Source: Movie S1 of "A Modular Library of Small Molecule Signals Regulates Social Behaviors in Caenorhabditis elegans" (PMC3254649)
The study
The authors compare the chemicals made by wild-type and daf-22 mutant worms, identify ascarosides that carry an indole group, and test synthetic samples of them on worm behaviour.

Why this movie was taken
It is an example of the spot assay, used to test how worms behave towards a point source of one compound, icas#3. The worms are wild-type (N2) hermaphrodites, used as young adults, on an agar plate. The image is greyscale with no fluorescent marker. Of the two small black circles (scoring regions), the left one received 100 fmol icas#3 and the right one is the control. Five worms were placed at each of two start spots, at the top and bottom. The large circle is not explained in the text. Playback is 40× actual speed; no clock or scale bar is printed, and total real time is not stated. About half of the 758 frames are distinct.

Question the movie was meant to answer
Do the worms' positions and movements differ between the icas#3 circle, the control circle and the rest of the plate, and if so, how?

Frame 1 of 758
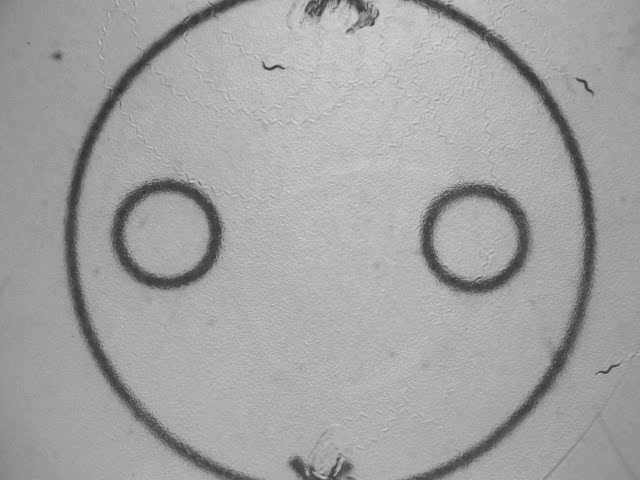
Young adult wild-type hermaphrodites are roaming over agar that carries one point source of icas#3, an ascaroside with an indole group. Worms make ascarosides as chemical signals, and DAF-22, a peroxisomal thiolase, is known to help shorten their fatty-acid side chains. A worm crawls on its side: motor neurons contract dorsal and ventral body-wall muscles alternately, so bends travel along the body and push against the agar. In other work, amphid sensory neurons in the head detect ascarosides and, through interneurons, alter speed, reversals and turns. The assay asks whether 100 fmol of icas#3 changes how often worms enter a spot, how they move there or how long they stay, compared with the control.

The worms have already begun to disperse. Three are clearly visible away from the start spots, one inside the large circle and two outside it, all bent in the S-shape of crawling. Wavy grooves in the agar record earlier travel, mostly around the upper start. One trail skirts the icas#3 circle's rim and faint marks lie inside the control circle, so worms have probably explored near both. Neither scoring circle holds a worm now, so no preference is evident; the remaining worms may be off view or hidden in the dark start marks.

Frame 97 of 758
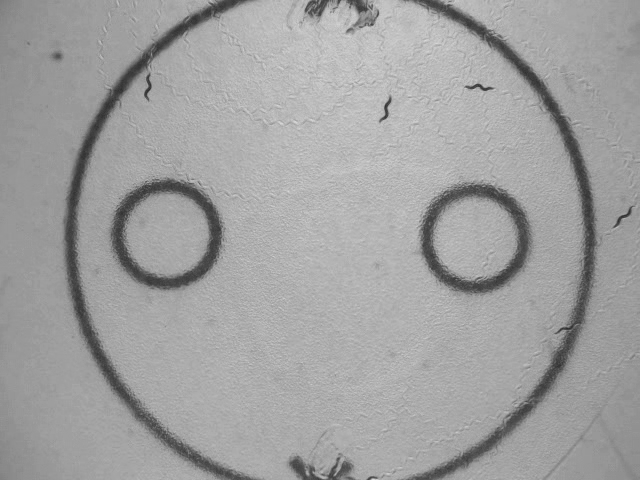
The worms are still searching widely, and nothing yet suggests that icas#3 is affecting them. They travel mostly in long forward runs, as fasted *C. elegans* often do when dispersing away from food, with the locomotor circuit sustaining head-to-tail bending and reversals kept infrequent.

The worm first seen inside the large circle left past its upper rim, while one from beyond the view crossed inward, leaving a fresh groove, and now crawls above the control circle. Toward the lower right, worms cross the rim in both directions, so the ink is no barrier. Two others now move inside the upper half, including one a few body lengths from the icas#3 circle. These arrivals support the idea that some worms were off view.

No worm is seen inside either scoring circle. With only 100 fmol applied, effective concentrations are probably confined near the spot, so most worms may not have sensed it yet; their spread is equally consistent with undirected roaming.

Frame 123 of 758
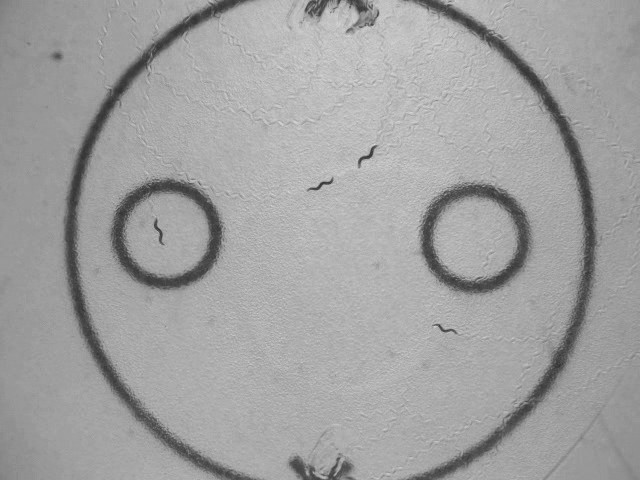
The first worm has now entered the icas#3 circle. It ran almost straight in from near the large rim, crossed the ink and is close to the centre, still bent in the S-shape of forward crawling. Per unit time it covers roughly a third less ground inside than on most of the approach, but it has made no reversal or sharp turn, so its locomotor circuit is still in a forward run, only a slower one. Sensing of the ascaroside could begin to slow it, yet the pace had already started to drop just before the ink. The straight path could reflect steering up a gradient, but chance alone could bring one worm here.

The two worms in the upper half both head toward the icas#3 side, the trailing one curving gradually downward. The leader, between the two circles, also slows, then stops advancing and slips slightly back, probably in a pause or the start of a reversal, so slowing is not confined to the source. Another worm comes in over the rim and passes below the control circle, which no worm enters. One entry is too little to establish attraction; how long this worm stays will be more telling.

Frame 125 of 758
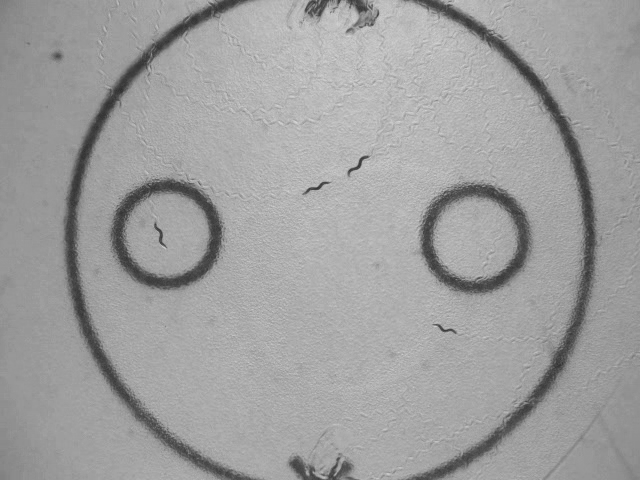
The worm inside the icas#3 circle is still crawling forward, but only slowly: it gains a small fraction of a body length toward the centre, its bends following the same track with no reversal or turn. Over the same brief interval, the trailing worm outside covers about half a body length. The difference could be a further slowing if the worm now senses the ascaroside, which would mean its motor circuit is propagating bends less rapidly.

That reading is weak, however, because the leading worm between the circles advances by a similarly small amount and the one below the control circle barely moves, so slow spells also occur well away from the source. The leader's renewed progress toward the icas#3 side favours a brief pause over a sustained reversal. The faster worm is closing on it, so touch could soon affect their movement as well. The control circle remains empty.

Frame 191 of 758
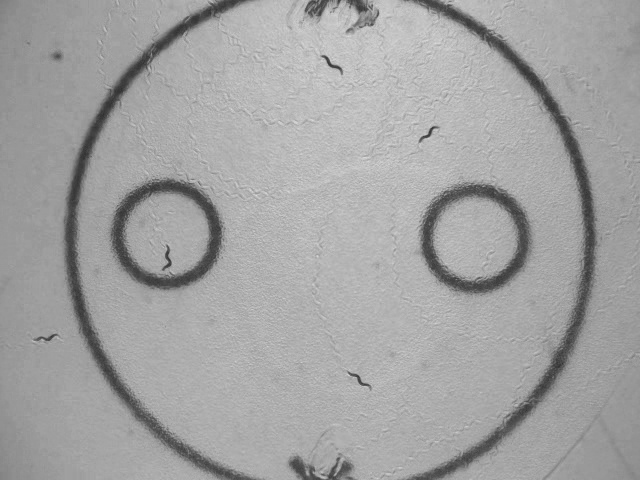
The worm inside the icas#3 circle has switched from a forward run to local back-and-forth movement. After nearing the centre it reverses by more than half a body length, creeps forward, reverses again, then bends its head sharply round and runs down to the lower inner edge, where it touches the ink, backs off slightly and touches it again. The end that led on entry still leads each forward bout, so the backward slides are true reversals, with the motor circuit handing control from forward to backward drive and back. A reversal followed by a sharp turn is the usual way a crawling worm changes heading. Its net pace also falls, so the earlier hint of slowing gains weight. Sensing of the ascaroside could explain this, as could a spontaneous bout of local search.

Other worms mostly keep roaming. Of the pair between the circles, one skirts close to the icas#3 rim, then turns away toward the upper start, while the other heads for the lower start, so proximity alone does not draw every worm in. The worm from below the control circle passes alongside it without entering. A newcomer outside the large circle runs in by about two body lengths, abruptly backs up by more than one, then creeps forward again, so reversals are not specific to icas#3; the contrast rests on one worm's prolonged stay.

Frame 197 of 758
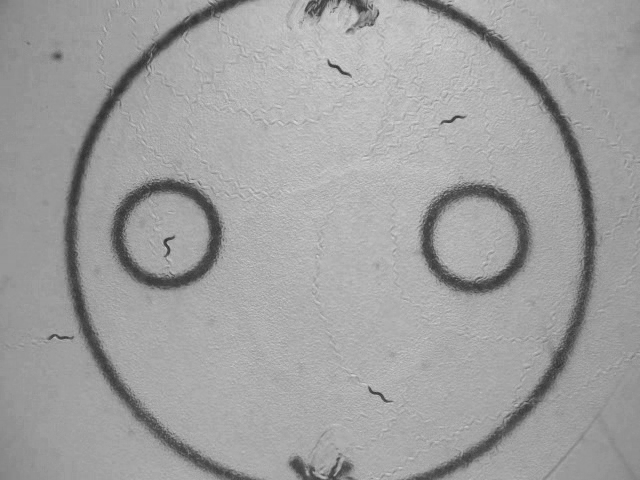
The worm inside the icas#3 circle turns back from the ink instead of leaving, prolonging its local search. It holds near the lower inner edge, then retreats a little under half a body length toward the centre, leaving fresh grooves behind, and its upper end swings sharply to one side. The lower end has led since the worm entered, so the upper end is apparently the tail and this is a reversal, with backward drive carrying the worm away from the rim tail first. One possibility is that sensory neurons in the head detect a falling ascaroside level near the edge and raise the chance of reversing, but contact with ink or a spontaneous reversal would look the same.

Two worms outside the scoring circles cover about a body length in forward runs, one climbing past above the control circle and one heading down the plate toward the lower start's side. The worm below the upper start moves even less than the icas#3 worm, and the formerly slow outsider now advances toward the large rim. Thus retention near icas#3 is better supported than specific slowing, though still by one animal.

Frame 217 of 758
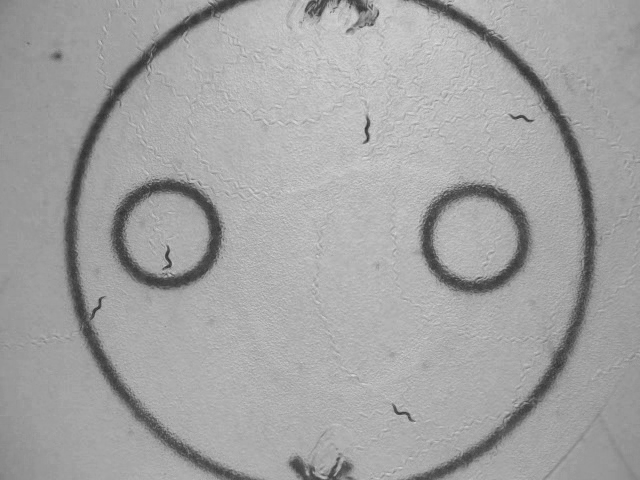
The worm inside the icas#3 circle again reaches the ink and turns back, which strengthens the case for retention. It moves down until its lower end touches the inner edge, holds there, withdraws about half a body length, then edges down again. Its crawling muscles stay active: it covers one to two body lengths but ends only about half a body length from where it began. What has changed most is persistence of direction, probably through frequent switching between forward and backward drive. Falling icas#3 near the edge could trigger this, but ink or a spontaneous local search could too.

Beyond the scoring circles, the worm near the lower start covers little more than a body length but keeps its heading. The worm passing above the control circle runs about three. The outsider crosses the large rim, bends toward the icas#3 circle, stalls just inside, then inches on. It may become a second entrant, though one turn does not show chemotaxis. The control circle stays empty.

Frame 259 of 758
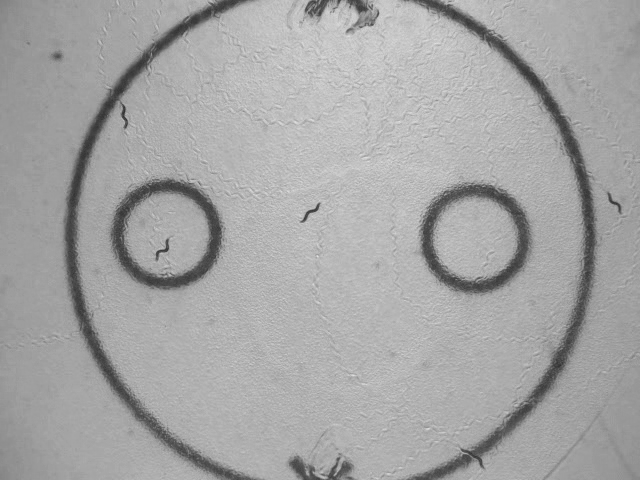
The resident worm's retention in the icas#3 circle continues, while a second worm shows that entry alone does not hold an animal. The resident backs away from the lower ink, then swings its head sharply to one side, reorients obliquely and flexes almost in place for the second half of the interval. This reversal followed by a sharp turn re-aims it without taking it out. Its forward drive now seems weak as well as often redirected, consistent with ascaroside sensing but also with a spontaneous pause.

The former outsider runs to the icas#3 circle, clips its inner margin, leaves a groove along the ink, exits and continues up to the large rim without an evident slowdown. It stayed peripheral, so it may have met too little icas#3 to respond; chance contact or individual differences are also possible.

The worm from the upper start runs between the circles, then stalls, backs up by rather more than half a body length and recovers only part of it, so stalling and reversing are again not unique to the source. Two others reach the large rim, one crossing quickly and one lingering on it. The control circle remains empty.

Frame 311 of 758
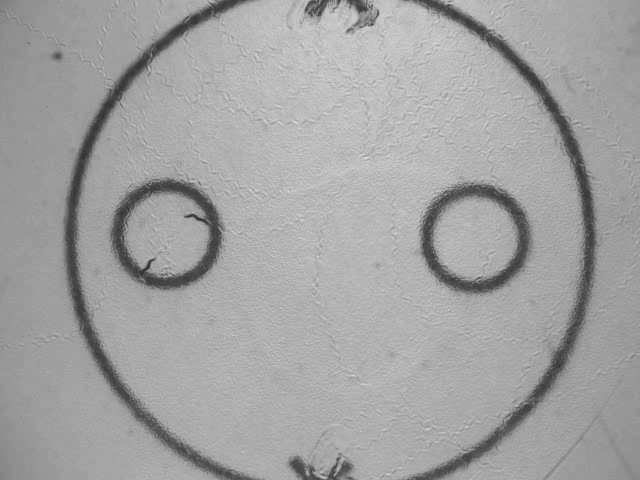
A third worm reaches the icas#3 circle, and it hesitates at the margin instead of running straight through. After its pause between the circles it creeps toward the source, then speeds up into a nearly straight forward run and brings almost its whole body inside the ink. It then backs up abruptly by about half a body length or a little more, so that it straddles the rim, waits there, and creeps forward again to about the depth it had first reached. Its motor circuit has probably switched to a brief reversal and then to slow forward drive. Because the reversal carried it outward, away from the centre, it is not by itself a sign of retention. Steering up an icas#3 gradient would fit the approach, but so would chance or a cue from the resident worm.

The resident stays, inching less than a body length head first toward the lower ink with small retreats; its head end now overlaps the ink, so it may yet exit. By contrast, the worm that clipped the circle keeps running out of view, as do two others outside the large circle. The only worms still clearly visible are the two at icas#3, and the control circle is empty. This strengthens the case for attraction, though numbers remain small.

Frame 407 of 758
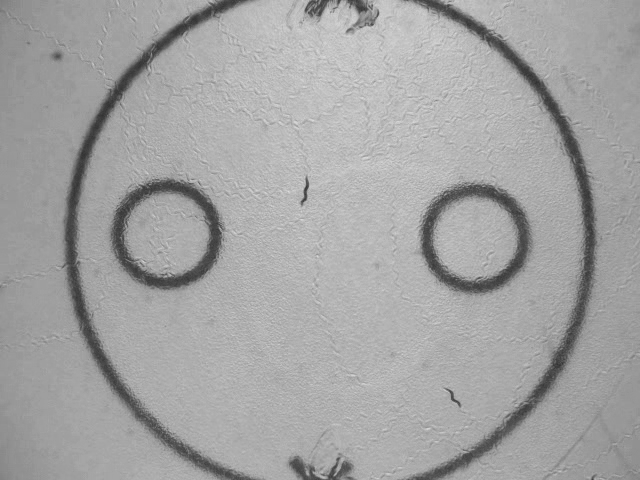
Retention at icas#3 proves temporary: both worms leave, and neither returns during this interval. The third worm lingers just inside the rim at first, shifting only slightly to and fro, then crosses the upper interior quickly, exits at the top, arcs steadily around and runs down between the circles. Its stay was a short hesitation followed by a full return to forward running.

The long-term resident backs off the ink and redirects once more, then crosses the rim head first on the side away from the control and, after a brief pause on the ink, runs almost straight out past the large rim. Directional persistence has returned, probably because its locomotor circuit has settled back into sustained forward drive. Sensory adaptation, leaving the effective source or the end of a spontaneous search could each explain this. It still covers only about half the distance of the other leaver per unit time, so some of its slowness may be individual or a lingering effect.

A newcomer crosses the large rim from the lower control side and runs inward. Both scoring circles are empty, so attraction now rests on past visits.

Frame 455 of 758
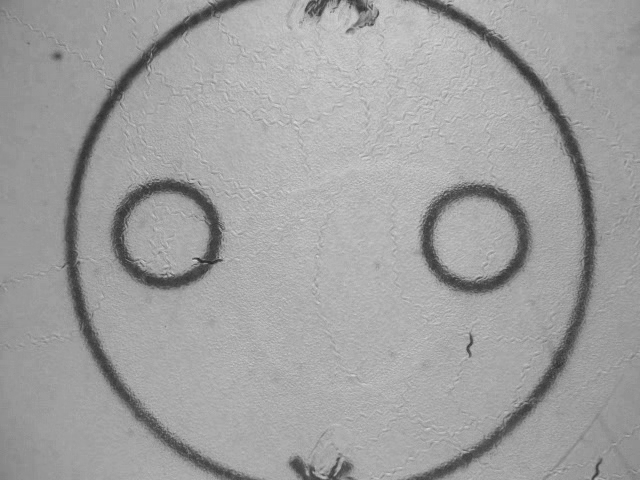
The third worm returns to icas#3 soon after leaving, so its exit was not a lasting loss of contact with the source. It bends its downward run steadily toward the circle, with no visible reversal, covering about four body lengths quickly. It then slows sharply at the ink and hovers there with small shifts and head bends, ending almost stationary with its head end inside. Gradual curving could be steering, in which head sensory input biases neck bending toward higher ascaroside levels. However, it has been circling in the same direction, and about as tightly, since well before it turned toward the source, so a constant turning bias would bring it back just as well. Slowing on arrival fits local sensing of icas#3, though contact with ink or a spontaneous pause remains possible.

The newcomer provides a useful comparison. It turns and runs up toward the control circle, then backs up about half a body length before reaching it. Reversals therefore occur away from icas#3 too. A worm outside the large rim hardly advances, so slowness is not unique to the source either. The slowing on arrival is better evidence for a response than the path, and this is a repeat visit by one animal.

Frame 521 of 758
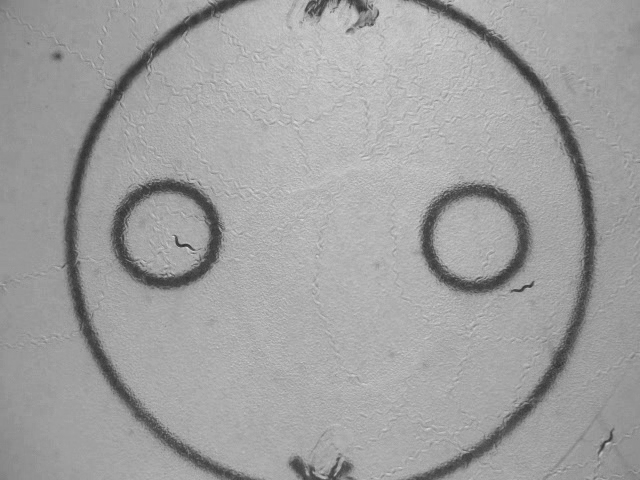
The third worm now shows at icas#3 what the first resident showed: it enters, reaches the middle, then loses directional persistence. It first slips slightly outward on the ink, then runs forward about two body lengths to near the centre. There it backs up more than half a body length along its entry path and shifts only slightly to and fro, without leaving. Its motor circuit has probably switched from sustained forward drive to backward drive and then weak, alternating drive. Because the turnaround came well inside, ink contact is a poor explanation here; sensing the ascaroside, or a fall in it after passing the peak, fits better, though a spontaneous reversal remains possible.

The worm near the control circle resumes its upward run, pauses at the rim for part of the interval, then veers along the outside without entering. The worm beyond the large circle gains only about a body length, with a slight retreat, so slowing and reversal are still not exclusive to icas#3. Repeated local search in two animals there is the stronger evidence.

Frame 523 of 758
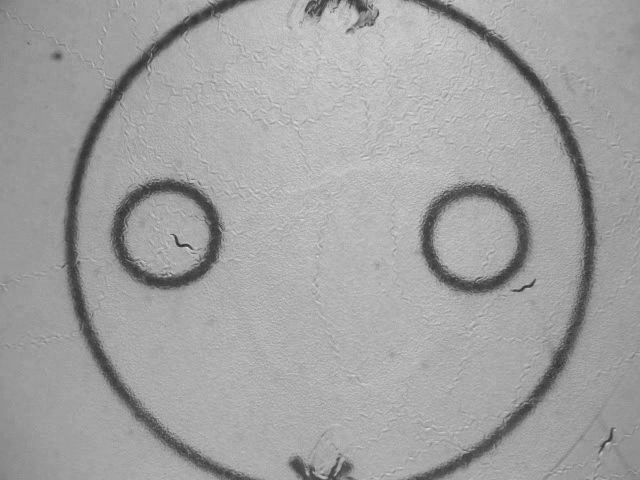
The worm at icas#3 remains in its weak to-and-fro state. It creeps only about a tenth of a body length back toward the centre, its bends sliding along nearly the same track, with no turn. If the inner end is still the head, as its entry run implies, the motor circuit has switched from backing up to slow forward drive, so the earlier reversal was short and did not start an exit. Continued sensing of the ascaroside could favour such low-speed local movement, but a spontaneous slow spell would look the same.

The interval is too brief to separate these. The worm beside the control rim moves just as little, still outside the circle, and the one beyond the large circle hardly shifts. This adds a moment of residence at icas#3, but no evidence of slowing specific to it.

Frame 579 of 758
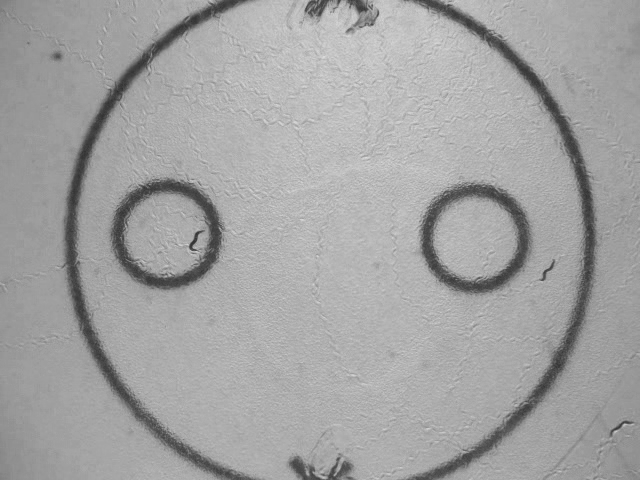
The worm at icas#3 again reorients instead of leaving, extending its local search. It first backs up by about half a body length or a little more toward its entry side, until its tail end reaches the ink, then bends its head deeply back and re-aims by roughly a right angle, ending obliquely near the inner ink edge. The tail end stays close to the old track while the front swings upward, so this is a reversal that ended in a sharp head swing, the usual sequence by which a worm changes heading. It then pushes its head up to the rim and slips back. Falling ascaroside away from the centre could raise turning probability by altering sensory input to the reversal circuit; a spontaneous turn would look similar.

The worm beside the control circle offers a partial contrast: it moves about one and a half body lengths away from the rim, keeping a similar heading apart from brief checks, but then backs up by about half a body length. The worm beyond the large circle also remains slow. Brief reversals and slow movement are therefore general, while prolonged residence with repeated reorientation has so far been seen only at icas#3.

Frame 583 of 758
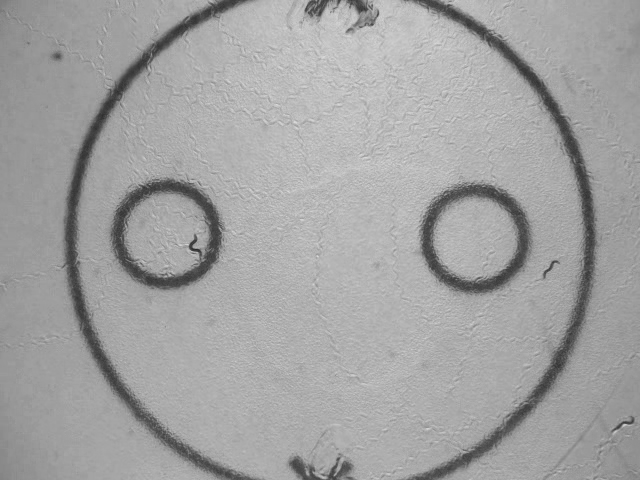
The worm at icas#3 switches direction again, so its local search goes on inside the circle. It draws its upper end, apparently its head, back from the ink and slides tail first by about a third of a body length toward the lower inner edge. This is a reversal that extends the slight backward slip seen before. The main bend stays almost fixed on the agar while the body passes through it, as in propulsive crawling, so its muscles are still driving travel and it is not just flexing in place. The head had just been near the ink on the side facing the control, so a falling ascaroside level or the ink itself could have prompted the retreat; spontaneous switching would look the same. The tail now reaches the area beside the lower ink, so backing out remains possible.

The worm beyond the control circle moves less, shifting only slightly along its body axis, and the one outside the large circle creeps and bends one end more sharply. The icas#3 worm is therefore not the slowest here: what sets it apart is repeated redirection within a small area.

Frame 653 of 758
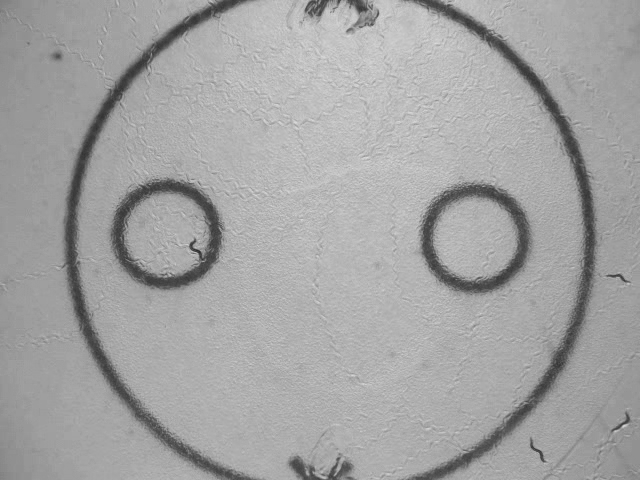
The worm at icas#3 stays, so the exit that seemed possible at the lower edge has not happened. It crawls forward and up by about half a body length, nearly straightens and pauses, then backs down until its tail is at the lower ink. There it bends its head sharply toward the rim facing the control, pulls it back and finishes almost where it started. Its motor circuit is probably alternating between weak forward and backward drive, which uses crawling effort without dispersal. The turnarounds at the lower ink happen with the tail there, so a falling ascaroside level sensed by the head does not readily explain those; the head's own retreat from the rim could have that cause. Ink contact or a spontaneous low-activity bout would also fit.

The worm beside the control circle does the opposite: it curves outward and covers nearly three body lengths across the large rim, stalling and backing up briefly once it is outside. However, the far outsider still flexes almost in place, so low net travel is not specific to icas#3. A newcomer appears beyond the lower rim. The control circle remains empty, making prolonged residence the clearest difference.

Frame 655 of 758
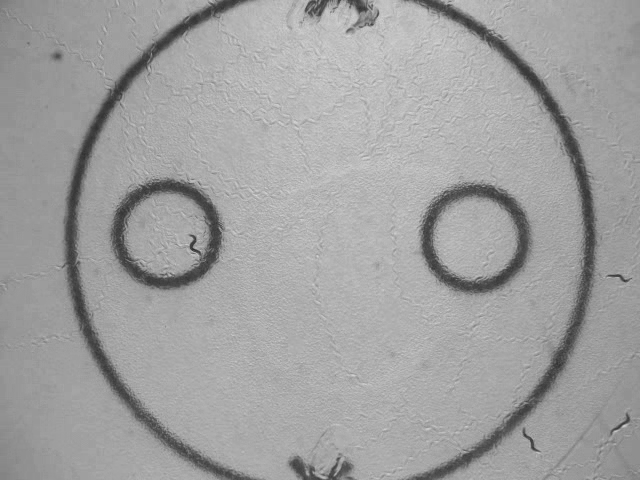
The worm at icas#3 switches direction yet again, drawing its tail away from the lower ink instead of backing across it. It slides roughly a fifth of its length toward the interior, and its upper end, apparently the head, curls into a new bend while the main bend stays nearly fixed on the agar. Its body-wall muscles are therefore producing real, if slow, crawling: weak forward drive that starts with a head bend. Since the head lies inside the circle, a drop in ascaroside at the lower edge is an unlikely trigger; the tail touching the ink or spontaneous alternation is simpler.

The newcomer beyond the lower rim covers nearly half a body length toward the large circle, consistent with a forward run, whereas the worm beyond the control side and the far outsider mostly flex in place. Slow movement thus remains general, and this brief interval only prolongs one animal's stay at icas#3.

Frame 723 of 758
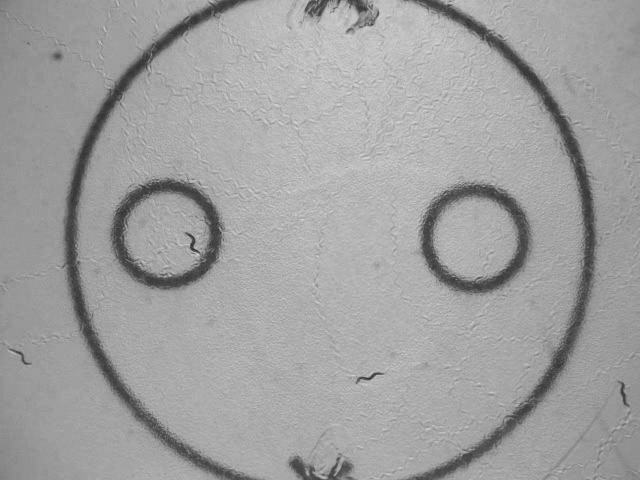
The worm at icas#3 stays through another bout of back-and-forth crawling. It moves head first into the interior, backs down until its tail is at the lower edge, goes forward again by about half a body length, then backs down once more, finishing almost where it began. Its motor circuit is therefore probably still alternating between forward and backward drive, keeping the muscles active with almost no net travel. Its head stays inside the circle throughout, so the switches from forward to backward drive happen without the head crossing the ink. Continued ascaroside sensing could keep forward runs this short, but so could the worm's own low-persistence state.

The newcomer shows how a dispersing worm differs. It runs quickly over the large rim, pauses well away from either circle and backs up by about half a body length, then resumes and curves past below the control spot toward the lower start, covering several body lengths. Its check shows that stopping and reversing need no icas#3, and its heading gives no sign of steering to the source. The far outsider creeps only about one body length but keeps its direction, so slowness need not mean local search. Another worm arrives beyond the icas#3 side. The control circle remains empty.

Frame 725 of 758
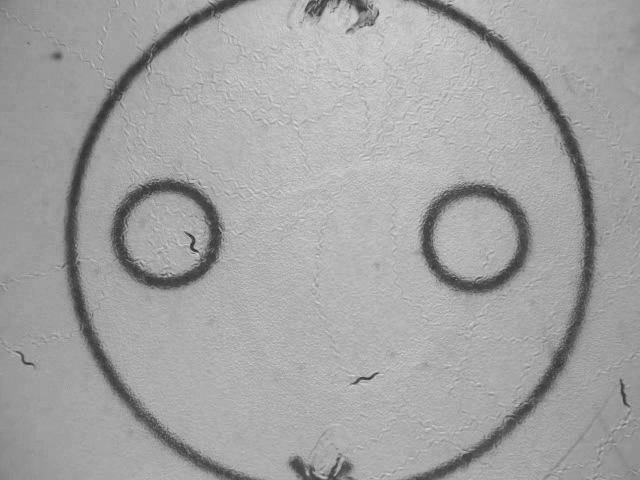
The worm at icas#3 stays in its low-displacement state: it slips less than a tenth of a body length away from the lower ink toward the interior, its bends keeping to the same track with no turn. If the upper end is still its head, this is slow forward movement, perhaps the first part of another short forward bout, with the motor circuit giving only weak drive. The step is too small to point to a new response to the ascaroside.

Over the same moment, the worm near the lower start and the arrival beyond the icas#3 side each advance about a fifth of a body length along their own axes, consistent with continued forward runs; the arrival's heading takes it below the source rather than straight at it. The far outsider barely shifts, straightening slightly, so low speed is again not specific to icas#3. The control circle stays empty, and this interval adds only a moment more of one animal's residence.

